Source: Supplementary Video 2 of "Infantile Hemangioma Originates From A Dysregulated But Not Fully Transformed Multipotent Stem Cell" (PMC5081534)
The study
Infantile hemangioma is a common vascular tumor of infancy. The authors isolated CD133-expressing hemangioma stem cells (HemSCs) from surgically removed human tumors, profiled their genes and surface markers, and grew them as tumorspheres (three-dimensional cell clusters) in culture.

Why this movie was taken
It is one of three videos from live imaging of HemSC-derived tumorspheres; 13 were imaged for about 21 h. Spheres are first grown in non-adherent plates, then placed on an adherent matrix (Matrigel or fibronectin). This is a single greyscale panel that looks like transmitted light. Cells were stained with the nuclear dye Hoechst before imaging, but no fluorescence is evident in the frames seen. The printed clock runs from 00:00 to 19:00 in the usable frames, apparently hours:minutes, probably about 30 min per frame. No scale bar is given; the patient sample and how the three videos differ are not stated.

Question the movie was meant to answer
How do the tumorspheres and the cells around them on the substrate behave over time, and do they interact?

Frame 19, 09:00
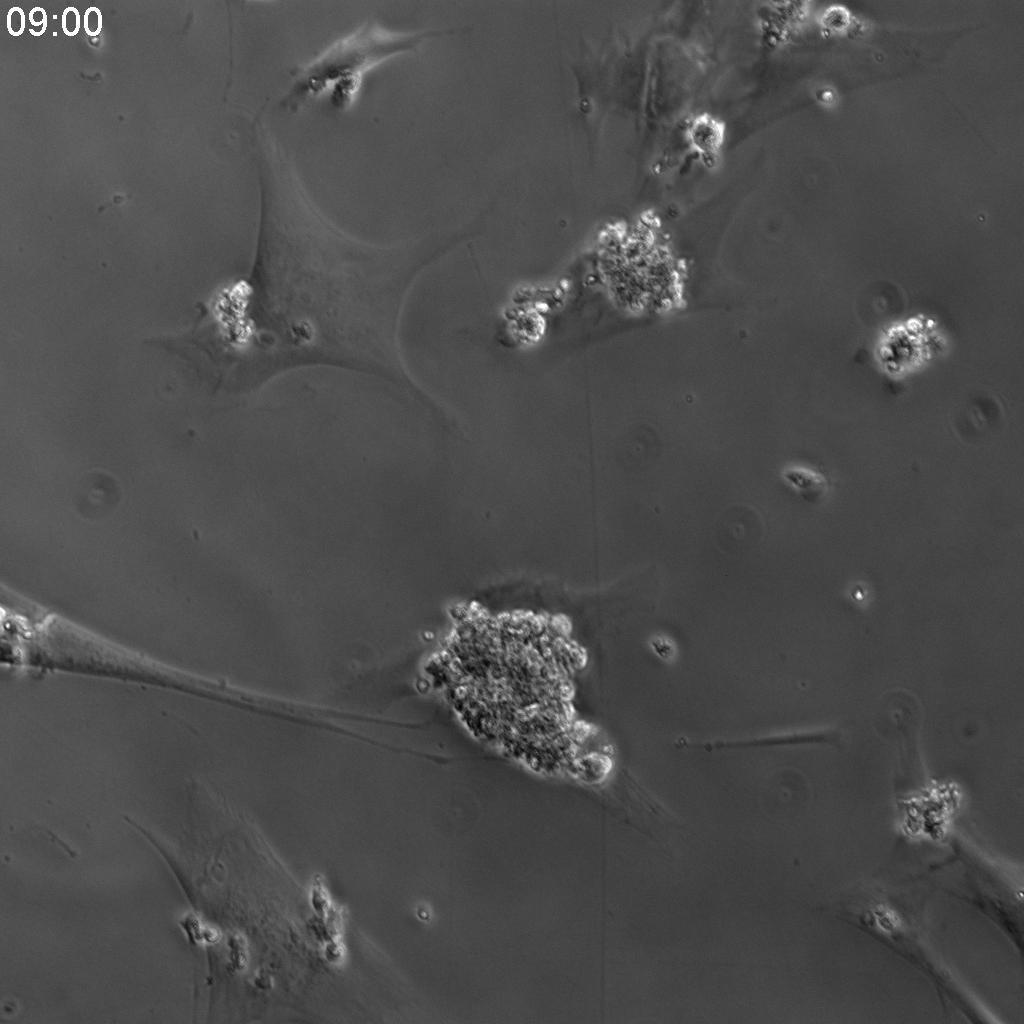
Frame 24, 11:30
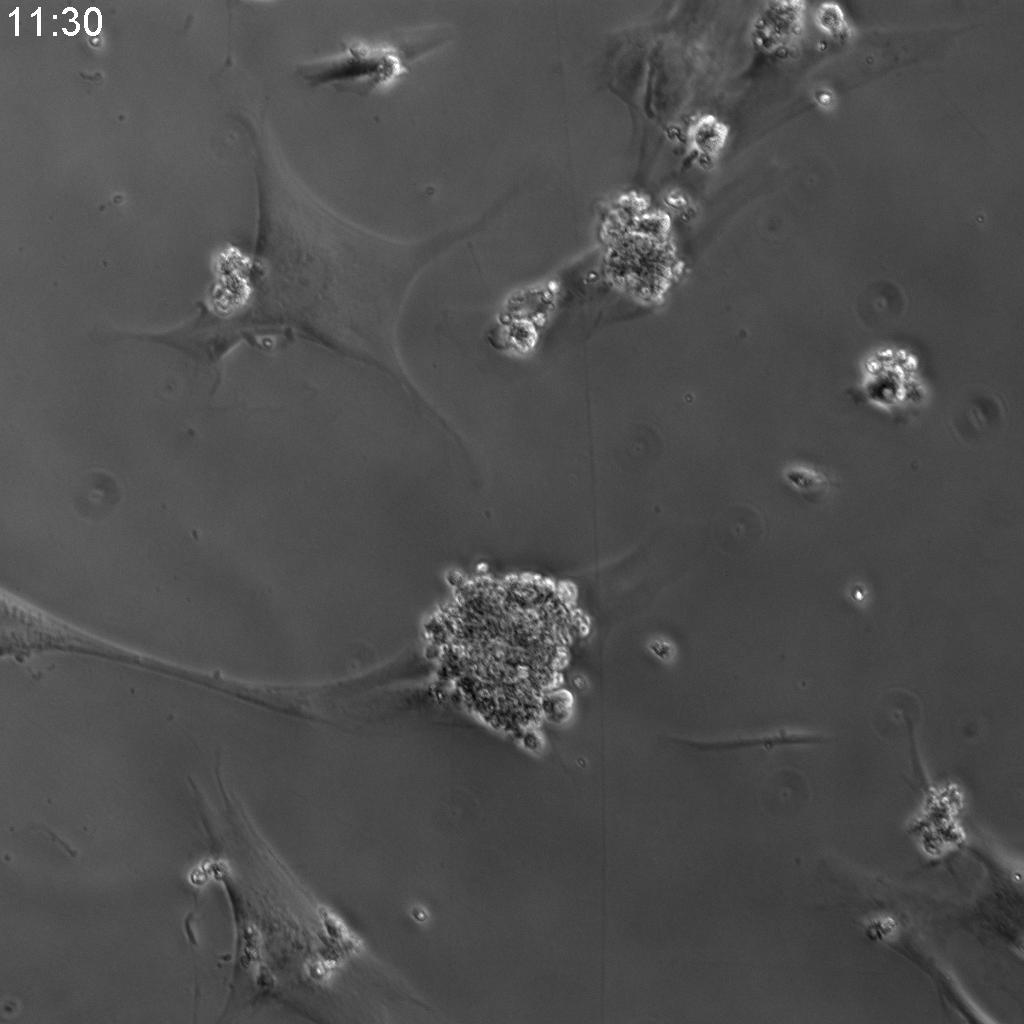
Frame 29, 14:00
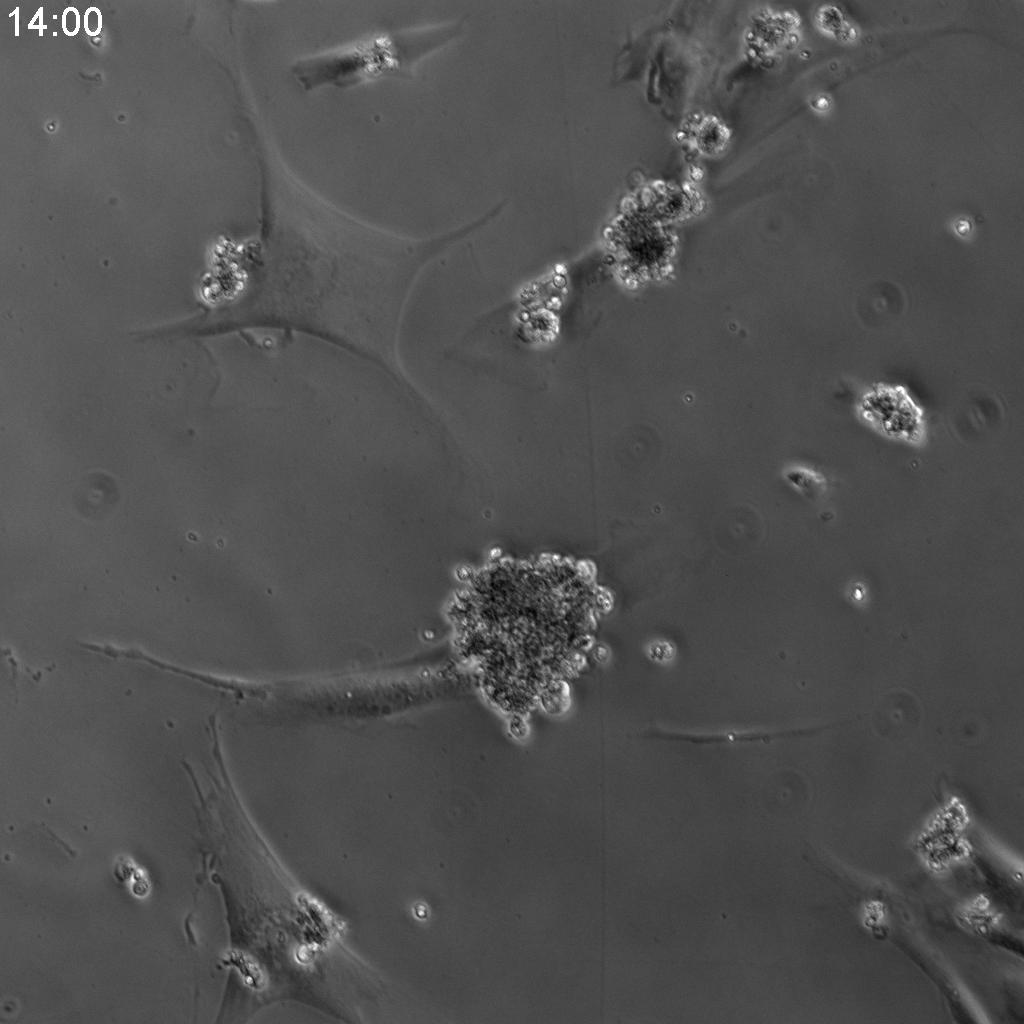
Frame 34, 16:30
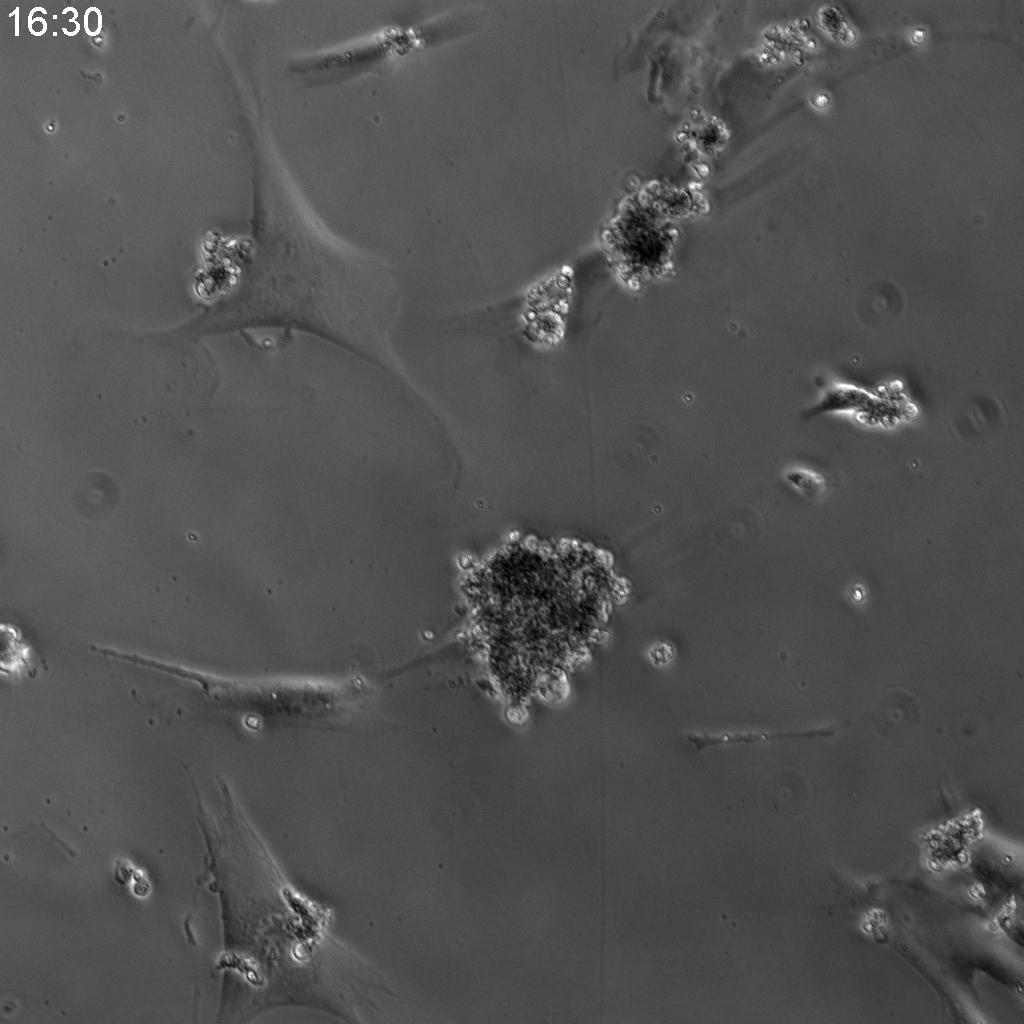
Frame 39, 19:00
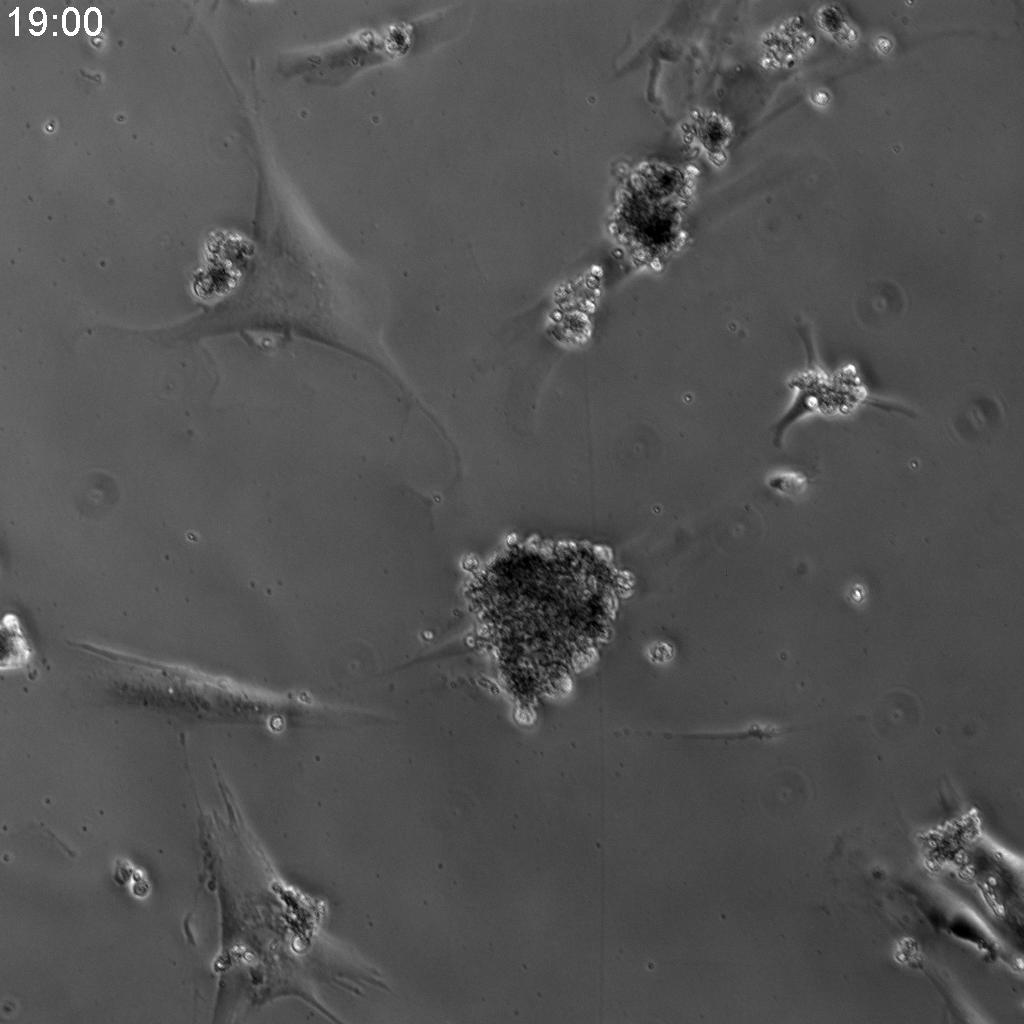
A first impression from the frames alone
Two separate spheres darken in the core together while their rims stay bright. Frames: from about 11:00, and clearly by 13:00-14:00, the interiors of the central sphere and the upper cluster turn steadily darker until 19:00. Their rim units stay bright and the central outline keeps about the same size. The small stationary particle beside the sphere and the general background do not darken in parallel, which argues against focus or illumination as the main cause. Knowledge: phase-type contrast falls when a mass becomes thicker, more scattering or more tightly packed, and cores of aggregates can also die or accumulate pigment or lipid. Inference: onset at a similar time in clusters of different size suggests a culture-wide trigger (medium depletion, Hoechst or light dose, serum or matrix response) or a shared compaction programme. A simple diffusion-limited dead core should depend on size, so the small upper cluster darkening at least as strongly is unexpected.

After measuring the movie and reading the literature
Six of 13 cell clusters turn dark inside
In three films, 6 of the 13 cell clusters I measured grew clearly darker inside from roughly 10 to 15 hours on, and four of them began within about two hours of each other, but the cause, including a slight focus change, is untested.

Not tested first: there is no focus series, viability dye or dye-free control, and my attempt to fit every cluster without selection failed. What follows separates what is seen from its cause.

Seen. Hemangioma cell clusters were filmed for 19 h on an adhesive surface. Both clusters named by the first reader darken inside while their rims stay bright: central core 1.20 to 0.56 of background, upper 1.28 to 0.37. Onsets are about 11:30 and 10:00, close but not identical, and the upper cluster shrinks by about a third.

Across three fields I measured 13 clusters. Six darken clearly, two weakly or uncertainly, five show no step. The four I fitted, one each in Videos 1 and 3 and two here, begin within frames 21-24.5, but they were chosen because they visibly darken. Two small ones begin only around frames 29-31. A shared onset is therefore a claim about four clusters, not about the culture as a whole.

Optics are not ruled out. The reader's reference particle changes at frames 24-27, fine detail rises in all three movies and the fields brighten by about 4%. Substrate marks in this movie and Video 3 show no step, but they drift by 10-20%, as much as a one-pixel blur would cause, and one stationary object in Video 1 does step. A small focus change remains possible, though bright rims beside cores that lose about 40-70% make it a poor sole cause.

Size is not ruled out either. Three large or medium clusters start before two of the smallest; the upper cluster, which starts first, and the large second sphere in Video 1, which never darkens, do not fit.

Untested cause. My preferred reading, at about 40%, is a chamber-wide change that makes some clusters denser or more scattering. Motion falls in two fields of three. General death is unlikely: adherent cells keep their shape and one cluster puts out protrusions late. Filming in one session is inferred.

The paper's Figs 6b and 7 show dark-cored spheres as uncommented stills, and the passages read do not mention darkening. The nearest paper opened, PMC13577338, links dark brightfield interiors to necrosis, depending on cell type. Only the near-shared timing of four clusters would be new, and it is not secured.

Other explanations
1. Focus drift, about 20%. FOR: particle A and two other loose objects change pattern at f24-27; fine detail rises at f24-28 in 3 of 3 movies; a stationary Video 1 object steps in contrast 0.78 -> 1.11 over f25-30; main object C falls 1.01 -> 0.76; the main dark spot and Video 3 marks drift down about 10-20%, as much as the 1-px blur control (9-26% loss). AGAINST: main and Video 3 substrate marks show no step at onset. Correlation is insensitive here: it stays 0.96-0.99 after blur, so only amplitude counts.
2. Illumination, phase ring or meniscus, about 10%. FOR: 4% field step at onset; core values also moved with the early background ramp (central 1.48 -> 1.25 over 0-4 h). AGAINST: cores fall about 40-70% while rims hold.
3. Separate compaction of each cluster, about 15%. FOR: upper area about -35%, central -12%. AGAINST: near-shared timing of four. The Video 3 cluster's area cannot be used: my window cut it.
4. Size or thickness effect, including a diffusion-limited core, about 15%. FOR: the big, central and Video 3 lower clusters start at f22-24.5, and two of the smallest at about f29-31. AGAINST: the upper cluster (about 7k px) starts first and gets darkest; Video 1's large second sphere never darkens.

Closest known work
Nearest opened: PMC13577338, brightfield dark spots in HT-29 and Hs766-T spheroids correlate with necrosis stain. Same: dark spheroid interior. Differs: daily images of cancer spheroids, cell-type-dependent link. Left as new: only the near-shared onset of four hemangioma clusters across three fields, which is not secured.
PMC11761550 (opened): phase-contrast image predicts MSC spheroid viability; single time point.
PMC6023212 (opened): monitors aggregation; passages retrieved report no darkening.
PMC4426301: could not be opened.
PMC11468280, PMC5962532 (abstracts only): Hoechst-type dye toxicity in live imaging.

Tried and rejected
First patch montage used wrong coordinates, redone in a check. Automatic masks jump for Video 1 big after f30 and the upper cluster after f34; tracked or fixed discs used instead (the Video 1 disc is fixed and includes sphere edge). My Video 3 lower-cluster window cut off the top of the cluster, so its area, rim and texture values are rejected; its disc lies near the cluster centre and is kept. Core texture freezing: inconsistent, central 0.16-0.95. Unselected all-cluster hinge fit: no output. Searches found no synchronous darkening report. No calls were left to run a missing test at this revision.

